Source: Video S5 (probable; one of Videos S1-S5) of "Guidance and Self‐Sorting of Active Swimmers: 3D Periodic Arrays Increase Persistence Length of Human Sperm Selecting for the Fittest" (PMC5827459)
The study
The authors load raw human semen into a flow-free channel containing a regular array of pillars (10 µm diameter, channel 50 µm high), and use experiments and simulations to test how the array affects sperm swimming and sorting.

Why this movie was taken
It is an experimental record of sperm inside the pillar zone, used to track their paths. Bright-field microscopy, 10× objective, no fluorescent marker. The regularly spaced round objects are the pillars. The thin dark lines are overlaid sperm tracks, already drawn in the first frame; the paper traced tracks with the ImageJ CASA plugin. Single panel. Recording was at 10 frames per second; the printed clock runs from 00:00 to 02:10 s, read here as about 2.1 s. Scale bar 50 µm.

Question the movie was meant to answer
What paths do sperm take among pillars of this spacing?

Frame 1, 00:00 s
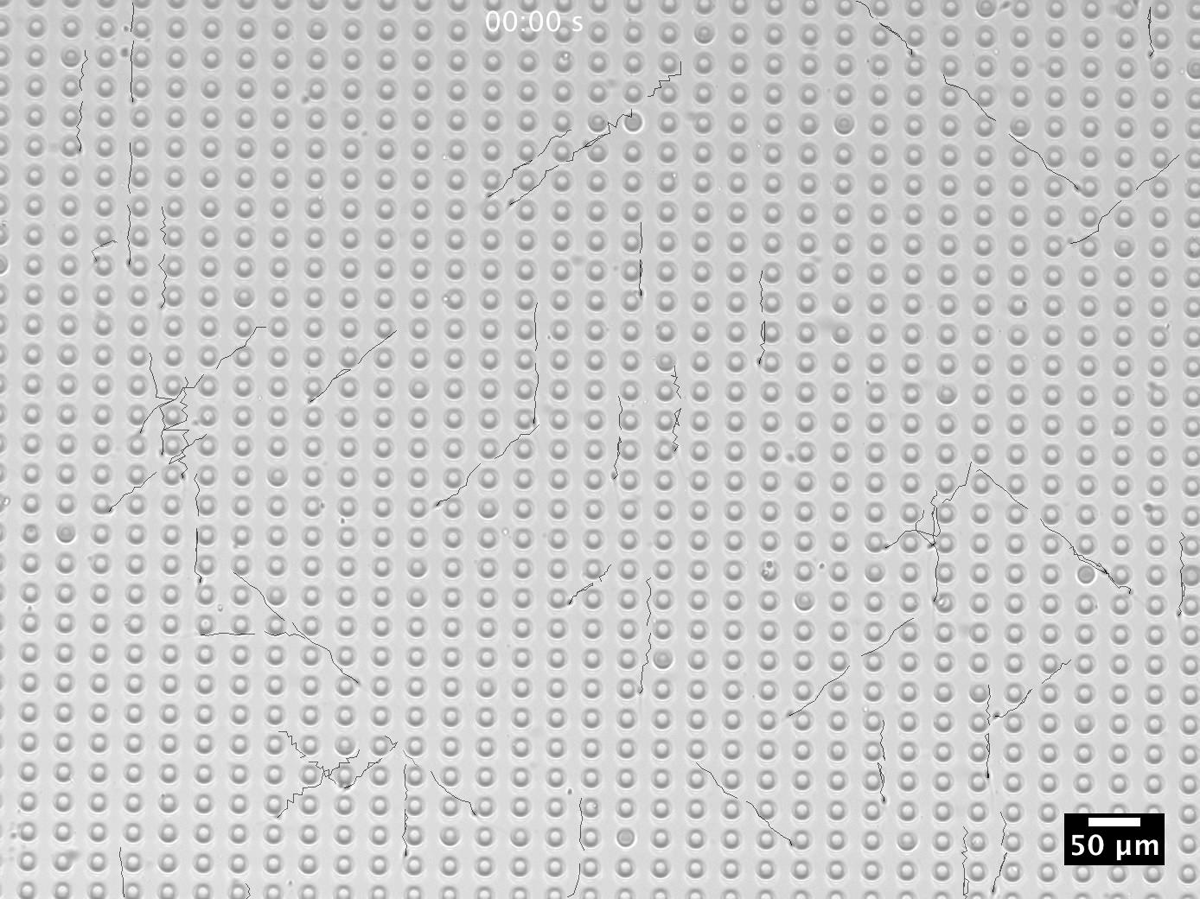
Human sperm from raw semen swim here through a flow-free grid of pillars, so any sustained progress must come from their own flagella. A human sperm is about 60 µm long, a 5 µm head and a 55 µm flagellum (PMC7299960), driven by dynein motors sliding microtubules against one another. Because the flagellum is longer than the pillar spacing, a swimming cell can touch or hydrodynamically sense several pillars at once. Human sperm elsewhere leave the outside of a corner over a range of angles (PMC4448824); the experiment asks whether repeated small obstacles likewise steer cells.

The overlaid tracks already suggest guidance. Many run along the wider gaps between columns, yet not down the middle: most lines hug the flanks of one pillar column. Others cut diagonally from gap to gap at about 40° to the rows, which is the lattice's own diagonal, and one runs along a row. Small zigzags may combine side-to-side head motion with tracking jumps, since 10 frames per second cannot resolve the usual flagellar beat.

Small dark heads sit at one end of many tracks, so the lines may show paths still to be swum, but one frame cannot establish direction. The pillar pitch is in the ratio of a 22 × 26 µm array; if that is its spacing, the printed scale bar overstates distances by about 1.3.

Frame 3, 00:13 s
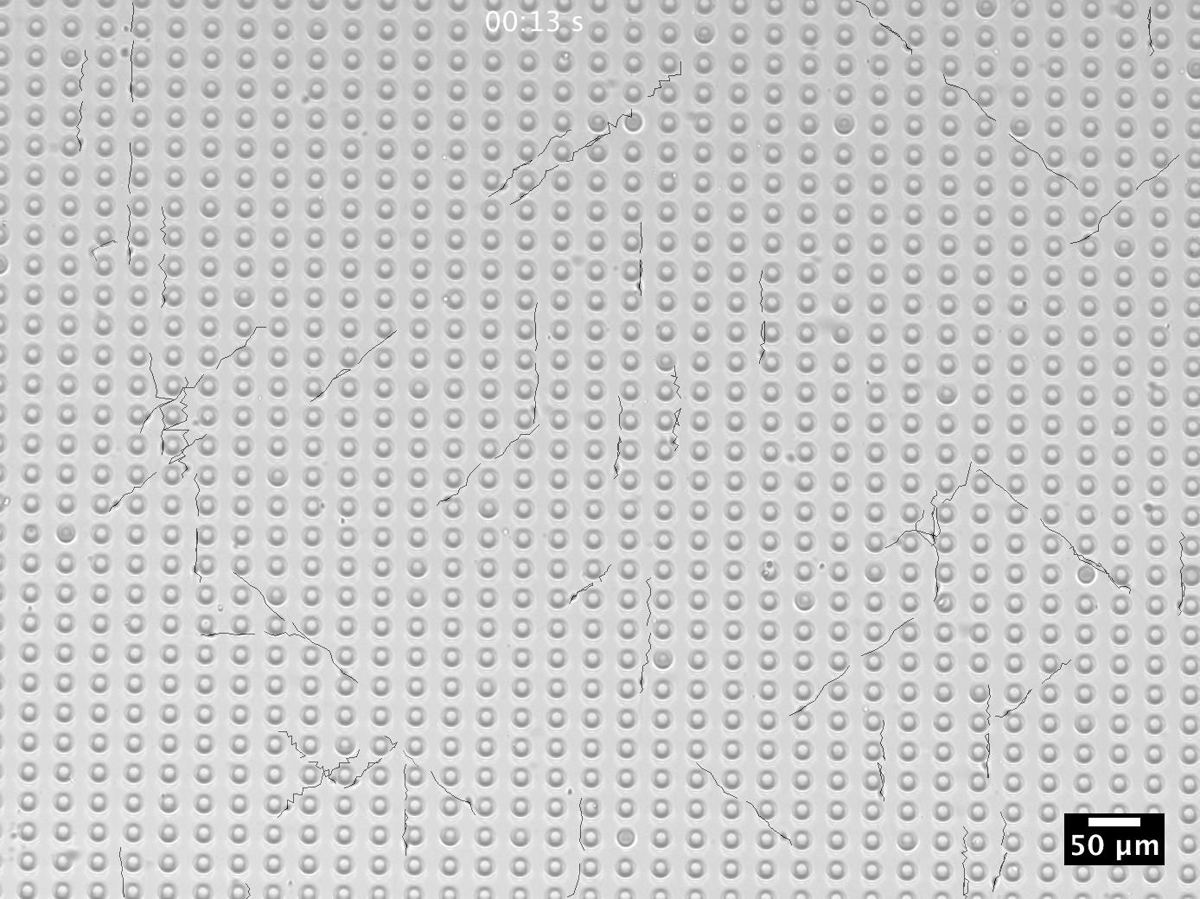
The sperm are swimming into the paths drawn ahead of them. Dark heads at the track ends have stepped along their lines, confirming that the overlay shows journeys still to come. Typical movers advanced roughly 7-9 µm, or about 35-45 µm/s, the lower figures taking the pillars as 22 × 26 µm and the higher ones taking the scale bar. The clock's last digits count sixtieths of a second, so about 0.2 s has passed. Either speed fits progressive human sperm.

Nearby specks stayed put, which argues against residual flow; the flagella must be pushing the cells, each tail trailing behind its head. Lane swimmers and diagonal swimmers alike head broadly toward the same side of the array, probably because they entered from a common source. Selective tracking is an unlikely cause, since almost every moving head lies on a drawn line.

Where a diagonal path meets the end of a straight one, each has its own head, so that apparent bend joins two cells' paths rather than one cell's turn. The interval is too short to show pillars redirecting anyone.

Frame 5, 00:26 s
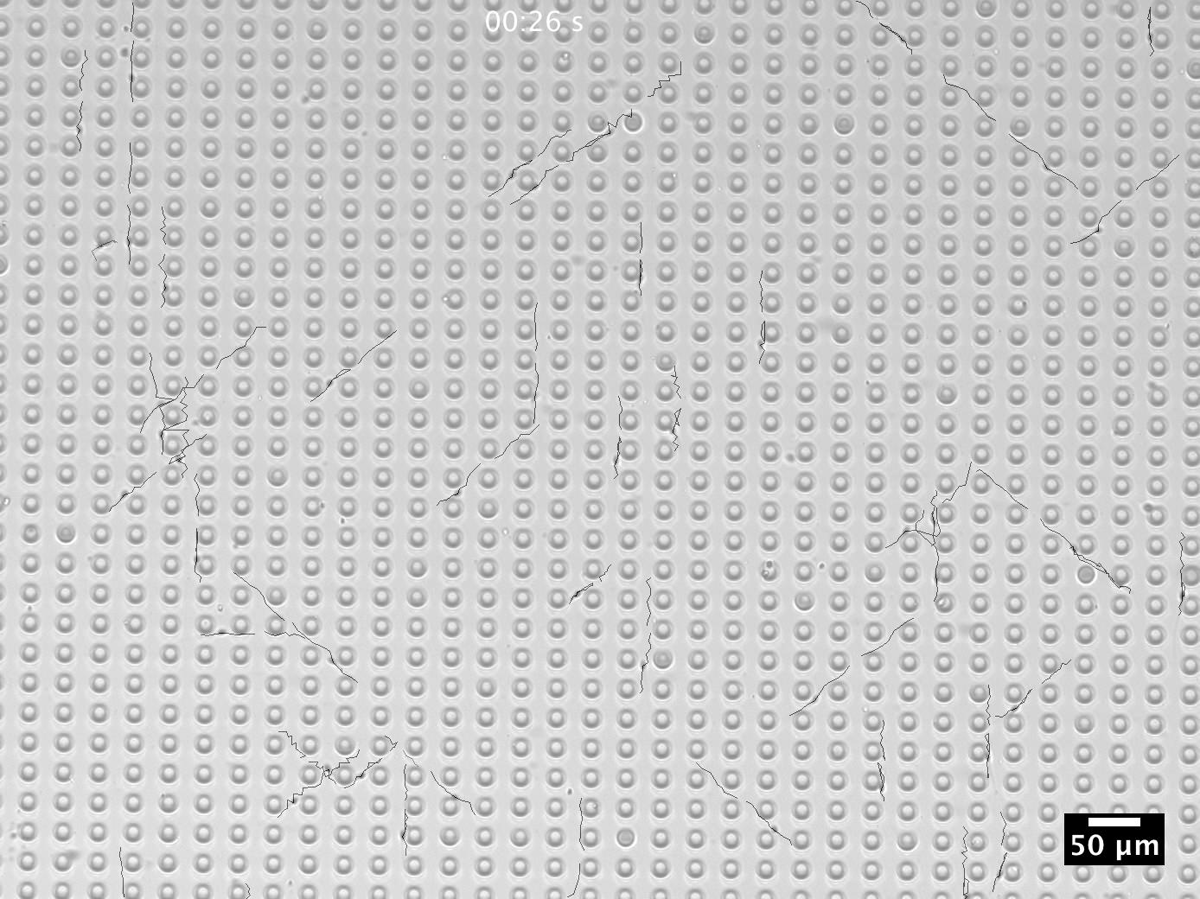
Nearly all the sperm keep swimming at a steady pace, each holding its heading through the gaps. Typical movers gained about another 10-11 µm by the scale bar, near 50 µm/s, or about 38 µm/s if the pillars sit at 22 × 26 µm. This is close to the earlier step, so most cells pass the pillars without stalling.

One sperm does not. Its head has swum up against the near side of a pillar, swung sideways along it and stopped there while its bent tail still trails behind. A head meeting a pillar nearly square-on probably has no easy way round, whereas a grazing cell slides by.

Another cell is swimming along a row, crosswise to the long lanes. It qualifies the shared heading noted earlier and shows that the narrower spacing does not block travel along that axis. Nearby, a diagonal swimmer's path kinks slightly beside a pillar and then resumes its slant. Contact or close-range fluid drag could produce that small deflection, as could the cell's own head swing. No cell has yet visibly switched lanes or reversed.

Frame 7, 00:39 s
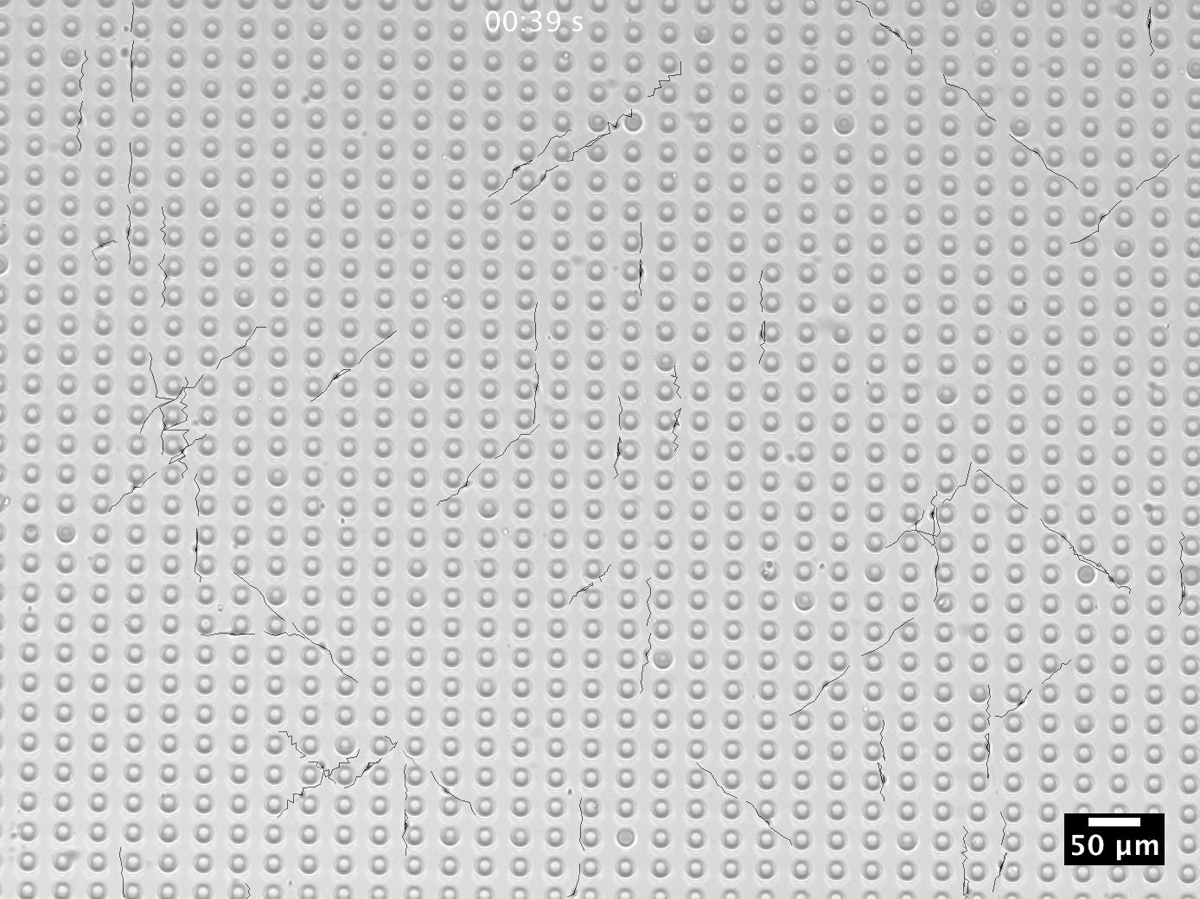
Most tracked sperm keep swimming at an unchanged pace, advancing about another 8-12 µm by the scale bar along their lines. Lane swimmers, diagonal swimmers and the cell crossing along a row make broadly similar progress, so at this spacing travel along any of these axes carries no obvious speed penalty.

The diagonal swimmer that was beside a pillar has now cleared it. Its head ran steeply along the flank, then returned to a shallower slant toward the next gap. The pillar therefore probably nudged this cell without capturing it: a 10 µm post offers little wall to follow, and the long trailing flagellum should resist a sharp turn. The cell's own head swing could still explain so small a kink.

Progress is not universal. The sperm that swung sideways against a pillar remains there, and a second, in a jagged cluster of tracks beside another pillar, has just slowed after swimming normally. The other tangled tracks are misleading: they hold several separate sperm passing close together, all progressing. Tracking swaps between neighbours probably drew the jogs. No tracked cell clearly reverses.

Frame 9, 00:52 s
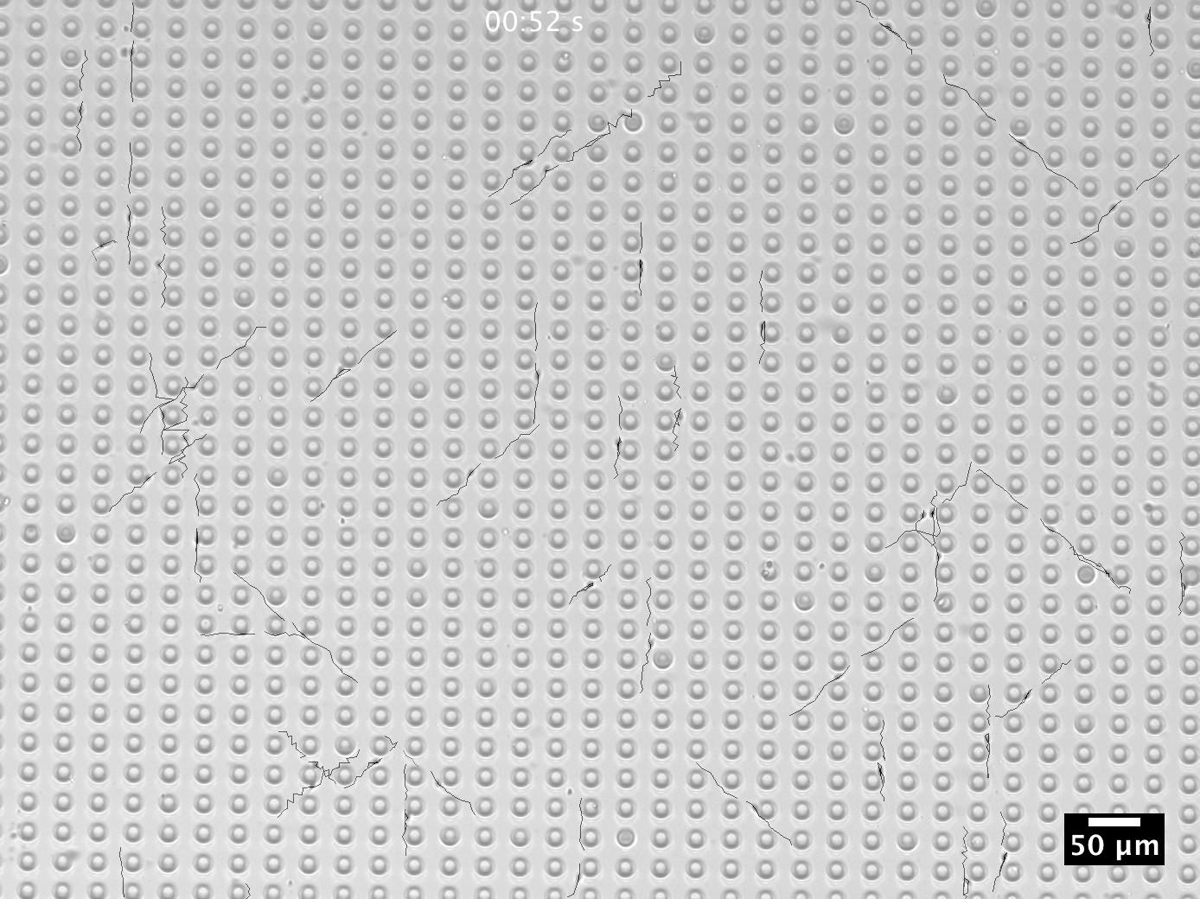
Most sperm are still swimming steadily along their chosen axes, gaining roughly another 8-12 µm by the scale bar in lanes and on diagonals alike. Over the four intervals a typical cell has covered about 40 µm, and the fastest nearly 70 µm, more than one pillar spacing. A cell that repeatedly collided and reoriented should show it over that distance, yet none of these turns back. Contact need not be brief, however: most lane swimmers keep their heads close along the flanks of one pillar column, so they are probably sliding past post after post on the same side. The lattice may be keeping cells aligned, but sperm also swim fairly straight in open fluid, so persistence alone does not prove guidance.

One diagonal swimmer has come up to where its path converges with the row-wise track; it has not yet shown whether it crosses or turns there. Two sperm lag well behind. The one turned sideways against a pillar barely moves, and the one in the jagged cluster has gained only about 1 µm. Since it swam normally earlier, a pillar probably holds it briefly, although weak beating is possible.

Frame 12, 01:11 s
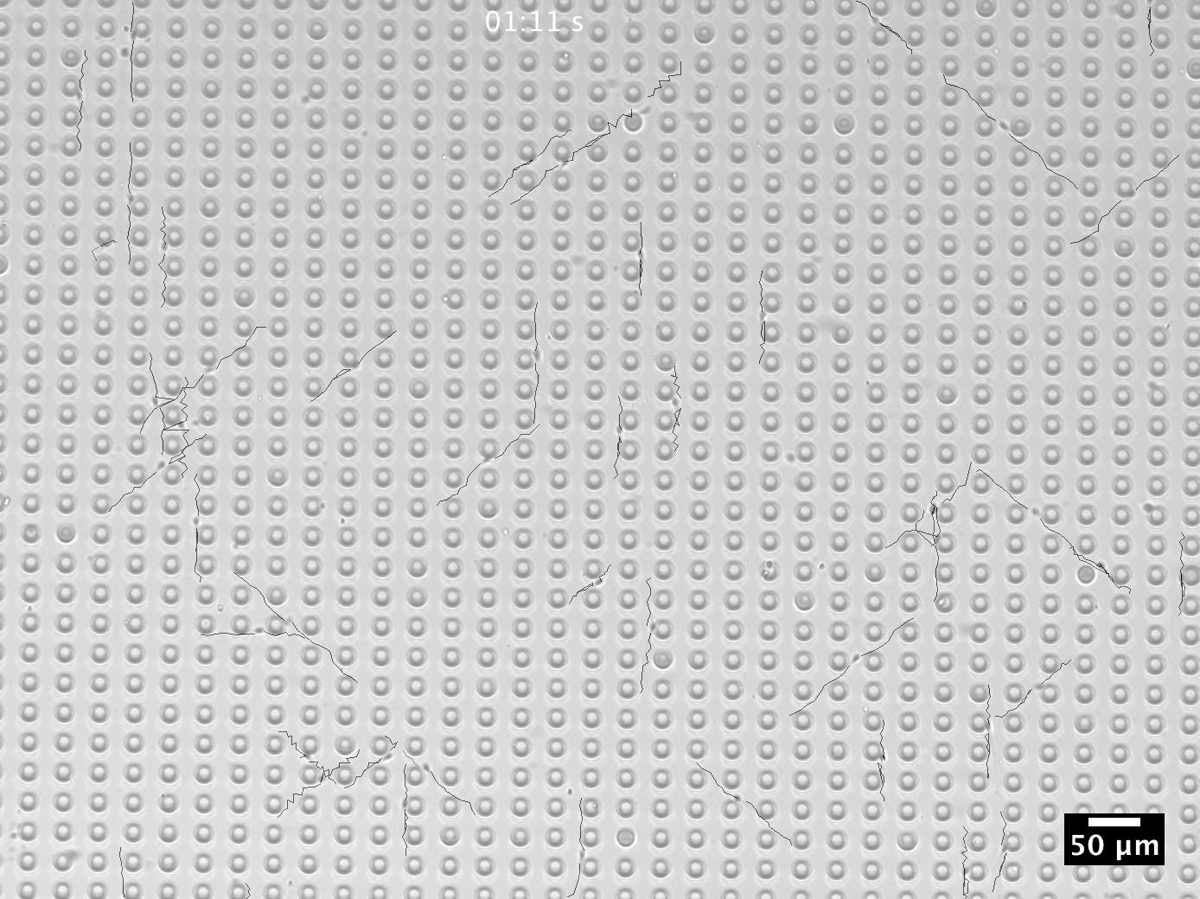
The diagonal swimmer near the row-wise track has passed the point where their paths converge and kept going along its own slant, with no turn into the row. The row-wise cell is still closing on that point from the side, so the two have not visibly deflected each other. Open gaps thus let a cell hold an axis it is already on, probably because the steady flagellar beat and long trailing tail resist reorientation.

Elsewhere, clear movers gained roughly another 12-20 µm by the scale bar over this longer interval, similar to their earlier pace. The row-wise cell gained about 15 µm, the same as the typical cell, so the narrower spacing still carries no visible penalty for it.

In the jagged cluster, a diagonal swimmer has come up to the slowed sperm beside the pillar until their heads overlap. The slowed cell has gained only about 5 µm, so the swimmer has simply caught up with it. The sperm turned sideways against a pillar is also still there, edging along the flank.

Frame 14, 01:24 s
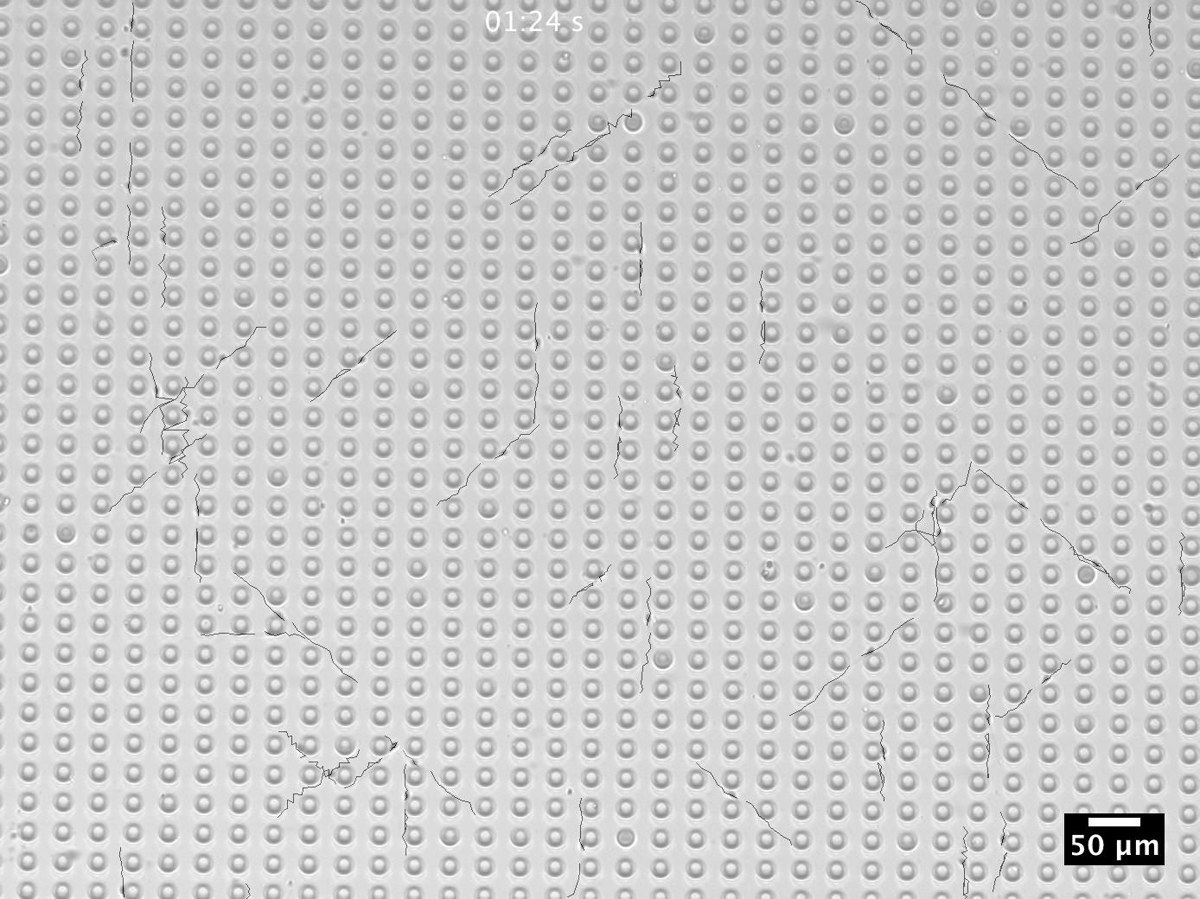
Most sperm keep their pace and headings, so the pillars still act more as obstacles to slip past than as traps. The clearest movers gained roughly another 8-13 µm by the scale bar, in both lanes and diagonals. The row-wise cell gained about 10 µm, matching them, and its head came within about 20 µm of the diagonal swimmer's without either turning or slowing. The diagonal swimmer continues away on the far side, passing close to a pillar without turning to follow its curve. A post this strongly curved probably offers too little wall to hold a cell driven forward by its beating tail.

In the jagged cluster, the diagonal swimmer has come out on the far side of the slowed sperm and kept its heading, so this close pass did not turn it. The sperm held sideways against a pillar suddenly slid about 10 µm along the flank and stopped again; its beating tail probably pushed it round the curve. Another diagonal swimmer has brought its head up against a pillar's flank and is now slowing there.

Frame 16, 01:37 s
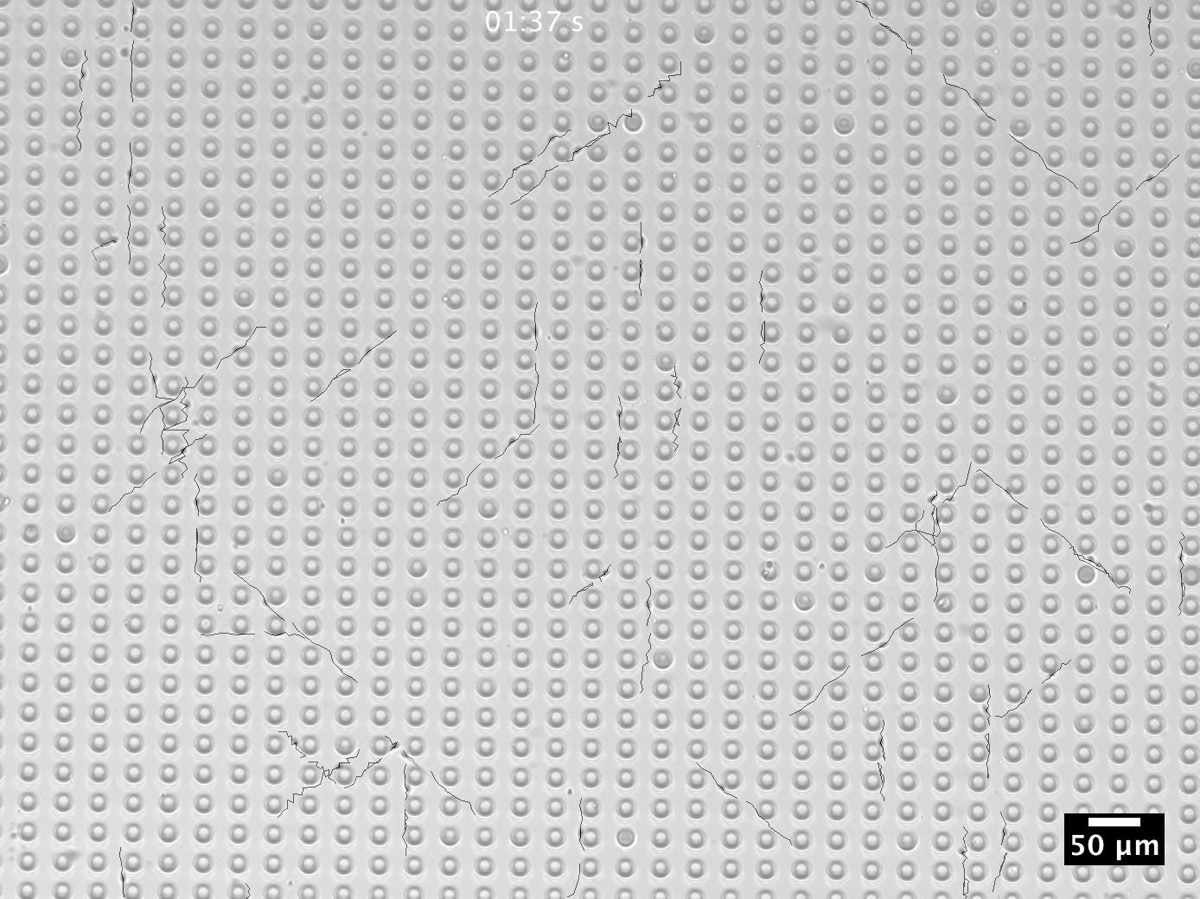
Most sperm keep up their steady forward swimming, which suggests that the flagellar beat is progressive. The clearer movers gain roughly another 8-13 µm by the scale bar, and the diagonal swimmers go on advancing obliquely from gap to gap without dropping into a straight lane. Hyperactivated sperm, by contrast, make deep tail bends and jump about. Few would be expected in raw semen, because seminal plasma carries decapacitation factors that must be removed before capacitation (PMC9040664). That probably helps explain the persistent headings, along with any alignment by the pillars.

The row-wise cell gains about 12 µm, as much as its neighbours, and shows no turn, while the diagonal cell moves farther away from it.

One diagonal swimmer has stopped at a pillar's flank, gaining less than 2 µm. It had been swimming normally just before, so it is neither immotile nor a tracking error. The pillar probably holds its head, while another swimmer closes in from the opposite diagonal. Elsewhere one lane swimmer is drifting across the middle of its lane from one column toward the next, so the hold of a column is not absolute.

